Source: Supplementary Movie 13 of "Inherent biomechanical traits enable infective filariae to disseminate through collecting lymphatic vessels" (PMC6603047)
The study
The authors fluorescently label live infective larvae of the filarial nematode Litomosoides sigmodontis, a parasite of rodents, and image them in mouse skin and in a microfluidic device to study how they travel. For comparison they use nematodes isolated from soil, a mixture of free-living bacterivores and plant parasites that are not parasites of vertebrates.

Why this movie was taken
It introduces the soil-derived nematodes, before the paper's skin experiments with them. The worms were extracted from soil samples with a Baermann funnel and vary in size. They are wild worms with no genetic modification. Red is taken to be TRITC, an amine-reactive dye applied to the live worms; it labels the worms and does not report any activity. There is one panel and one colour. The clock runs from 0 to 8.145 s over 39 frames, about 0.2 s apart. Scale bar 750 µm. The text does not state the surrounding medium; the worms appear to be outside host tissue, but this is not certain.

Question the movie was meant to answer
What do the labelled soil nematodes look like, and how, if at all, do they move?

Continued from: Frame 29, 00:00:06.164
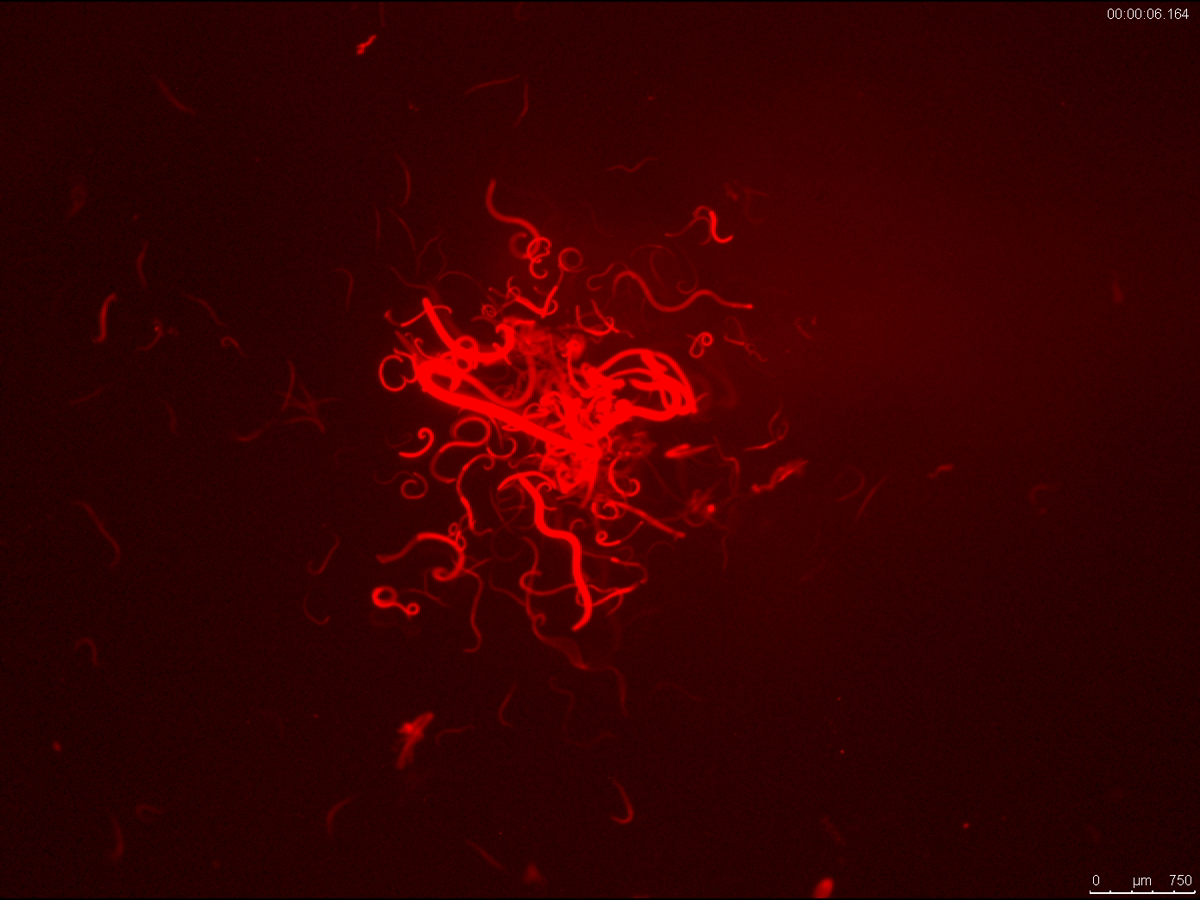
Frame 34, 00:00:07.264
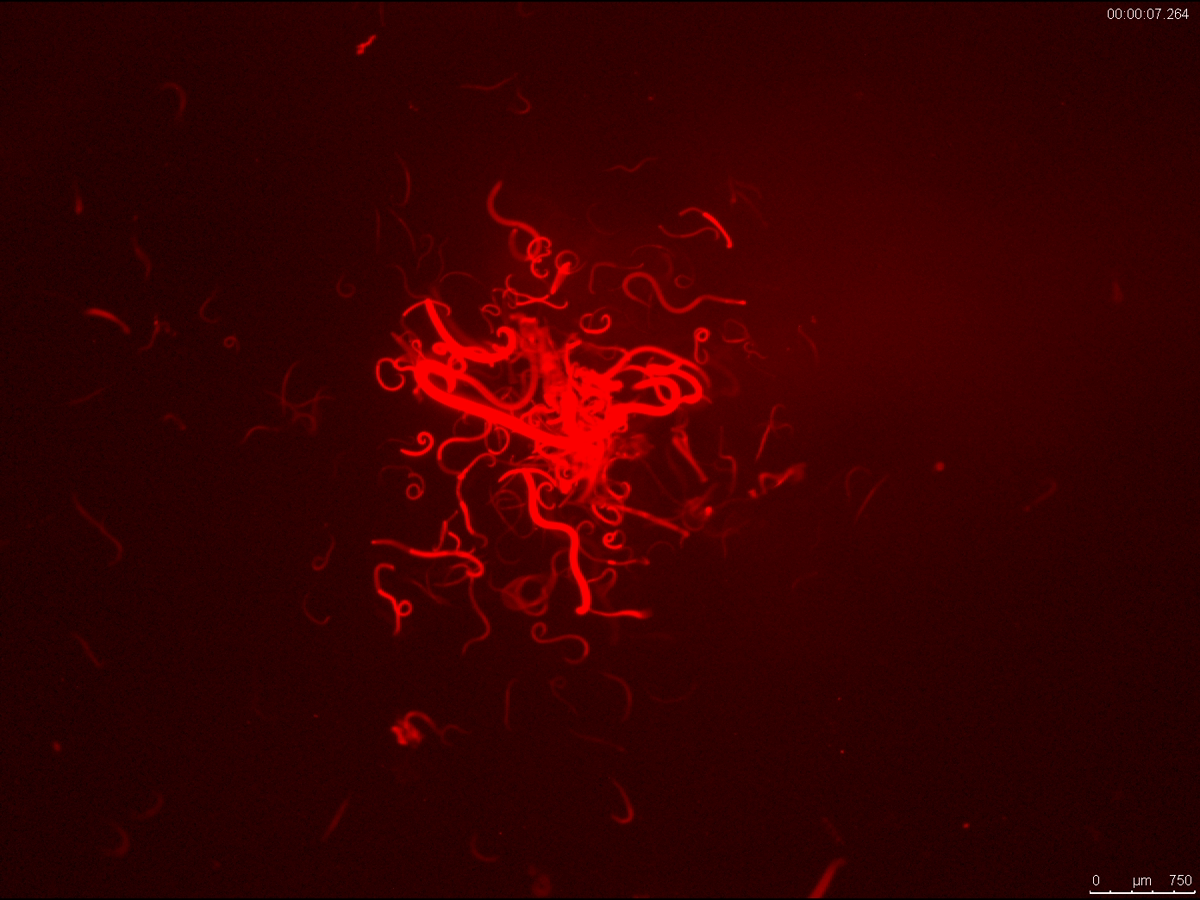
The worms are still actively flexing, and some appear to bend out of the focal plane. A worm just right of the clump changes from a short, blurred patch to a C and then an elongated body within about 0.66 s, so it was probably foreshortened by pointing up or down. A loose worm on the far left curls into a tight ring and a blurred knot before re-emerging at nearly a right angle to its old orientation, which suggests that free worms can turn their whole bodies by one deep bend, as C. elegans does in its omega turns (PMC5030097).

At the lower left, the long-held ring finally opens over about a second while the smaller ring near the other end persists, again pointing to separate control along the body. The worm that sprang straight below the thick worm first coils at one end, then forms an S. The long worm above and right of the clump deepens its bends, and the middle one shifts another 70-80 µm outward while the outer tip draws back about 50 µm. A slow wave pushing the body inward would do this, but so would tighter bending that simply shortens the worm. Travel remains small around the clump.

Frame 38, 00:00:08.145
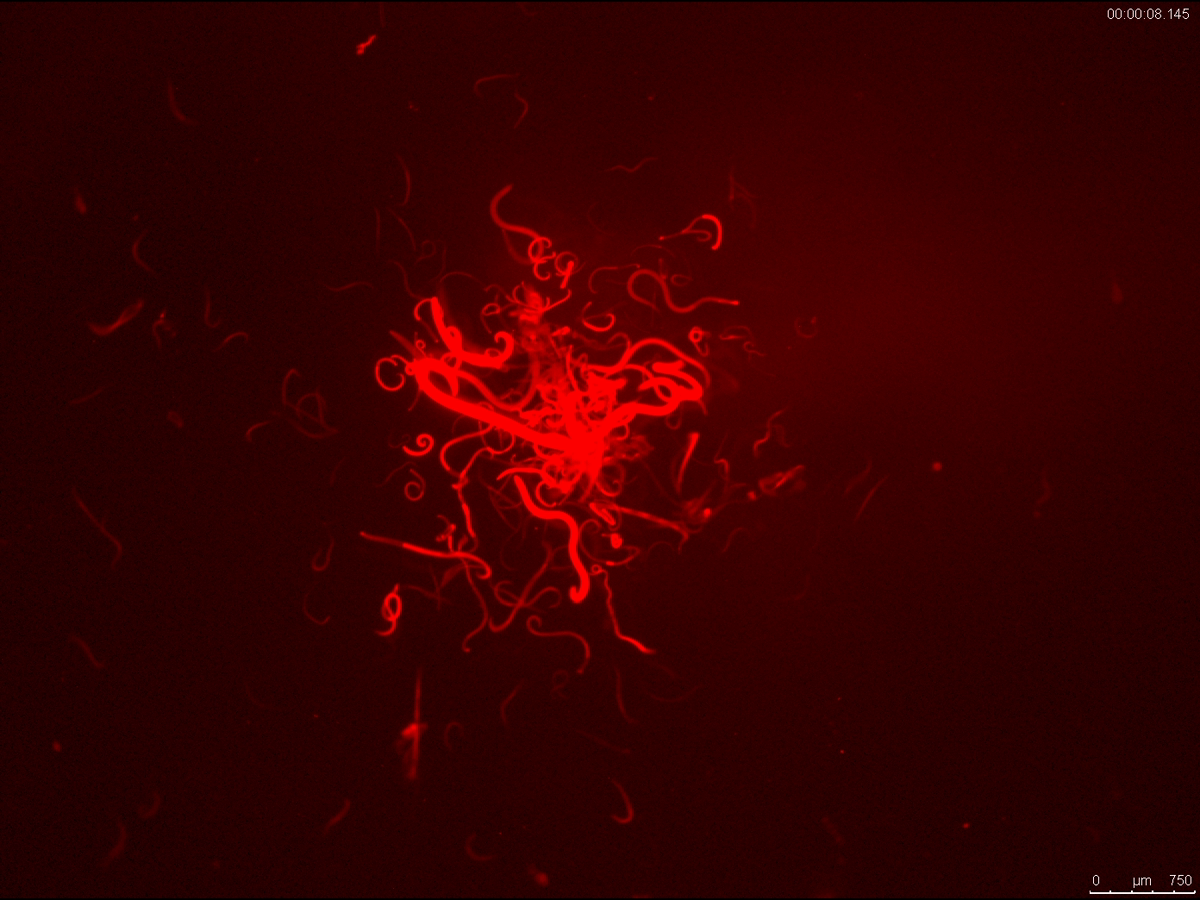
The worms are still bending vigorously at the end of the 8 s film, with coiling and extension continuing side by side. At the lower left, the lower worm draws its body back into a larger, compact coil over about 0.9 s, while its neighbour straightens all but one hooked end. Well below that pair, one of the worms held in the small bright knot swings from an arch to a straight line within about 0.44 s without leaving the knot, so entangled worms flex strongly but are held in place.

A slender worm swings from sideways to downward and separates visually from the thick worm, whose own end forms a small hook.

The long worm above and right of the clump keeps its bends while its outer tip draws back about another 50 µm and its inner end curls in, so a sustained travelling wave remains unproven. A worm at the lower edge bends and disappears, by leaving the field or the focal plane. Worms in and around the clump end near their starting places. Small free ones do not: over the whole film one near the lower edge moves about 0.55 mm, and others shift 0.2-0.3 mm in different directions while debris and a C-shaped worm stay still. Free worms therefore swim, while tangling probably keeps the rest in place.

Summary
Nematodes move by bending: lengthwise body-wall muscle contracts on one side while the other lengthens, working against a pressurised body cavity and elastic cuticle. The film shows the bending; the mechanism is known from other work. The TRITC-labelled worms range from a few hundred micrometres to at least 1.3 mm, and many lie in a tangled central clump. From 0 to 1.5 s neighbours change shape independently, and a thick worm below the clump straightens; by 2.6 s it is S-bent again. Around 3.7–4.6 s many worms coil tightly, and the large hooked worm above and right of the clump closes, then opens. It shows a chain of alternating bends by about 6 s. Coiling and extension then continue side by side to 8.145 s, with some worms apparently bending out of the focal plane. Large loops in the clump also reshape, but the clump stays put and most worms in and around it gain little distance, probably because they are tangled together. A few small free worms do travel, by about 0.2–0.55 mm.

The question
The movie answers the question partly. It clearly shows what the worms look like: slender, tapering bodies of very unequal size and brightness, held straight or in S shapes, hooks, C shapes and rings (0 s). It also clearly shows active movement: the thick worm's straightening by 1.540 s and renewed S by 2.640 s, the upper-right worm's opening from a closed loop to a chain of bends between 4.2 and 5.3 s, and the lower-left worms' unsynchronised coiling. Small free worms move off in different directions, the fastest at about 70 µm per second, while debris stays still, so they are swimming rather than drifting together. The same group put soil nematodes in buffered saline before TRITC staining (PMC6978462), so a liquid medium is likely but not certain here. Eight seconds, crowding and about 0.2 s sampling prevent judging how well the large worms can crawl or swim. A sustained travelling wave is not proven.

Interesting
First, one lower-left worm appears to hold loops near both ends at 6.164 s, then opens one while keeping the other. This could mean that body regions are controlled separately. I am moderately sure, since overlapping worms could mislead; isolating single worms and measuring curvature along the body would test it.

Second, some coils open within about 0.22–0.44 s, faster than they form in some worms. Elastic recoil of the cuticle may assist opposing muscle. The fast opening is fairly certain, the cause a guess; faster filming of active and muscle-paralysed worms, gently bent and released, would separate the two.

Third, near the lower edge a C-shaped worm keeps the same posture and place throughout, while a small worm beside it moves about 0.55 mm. This argues against a current there and for self-propulsion. The still worm could be quiescent, stuck, dye-damaged or dead; labelled filarial larvae moved vigorously soon after staining but died 3 to 5 days later (PMC6978462). Its stillness is clear, its cause unknown; touch, a viability dye and unstained controls would help.

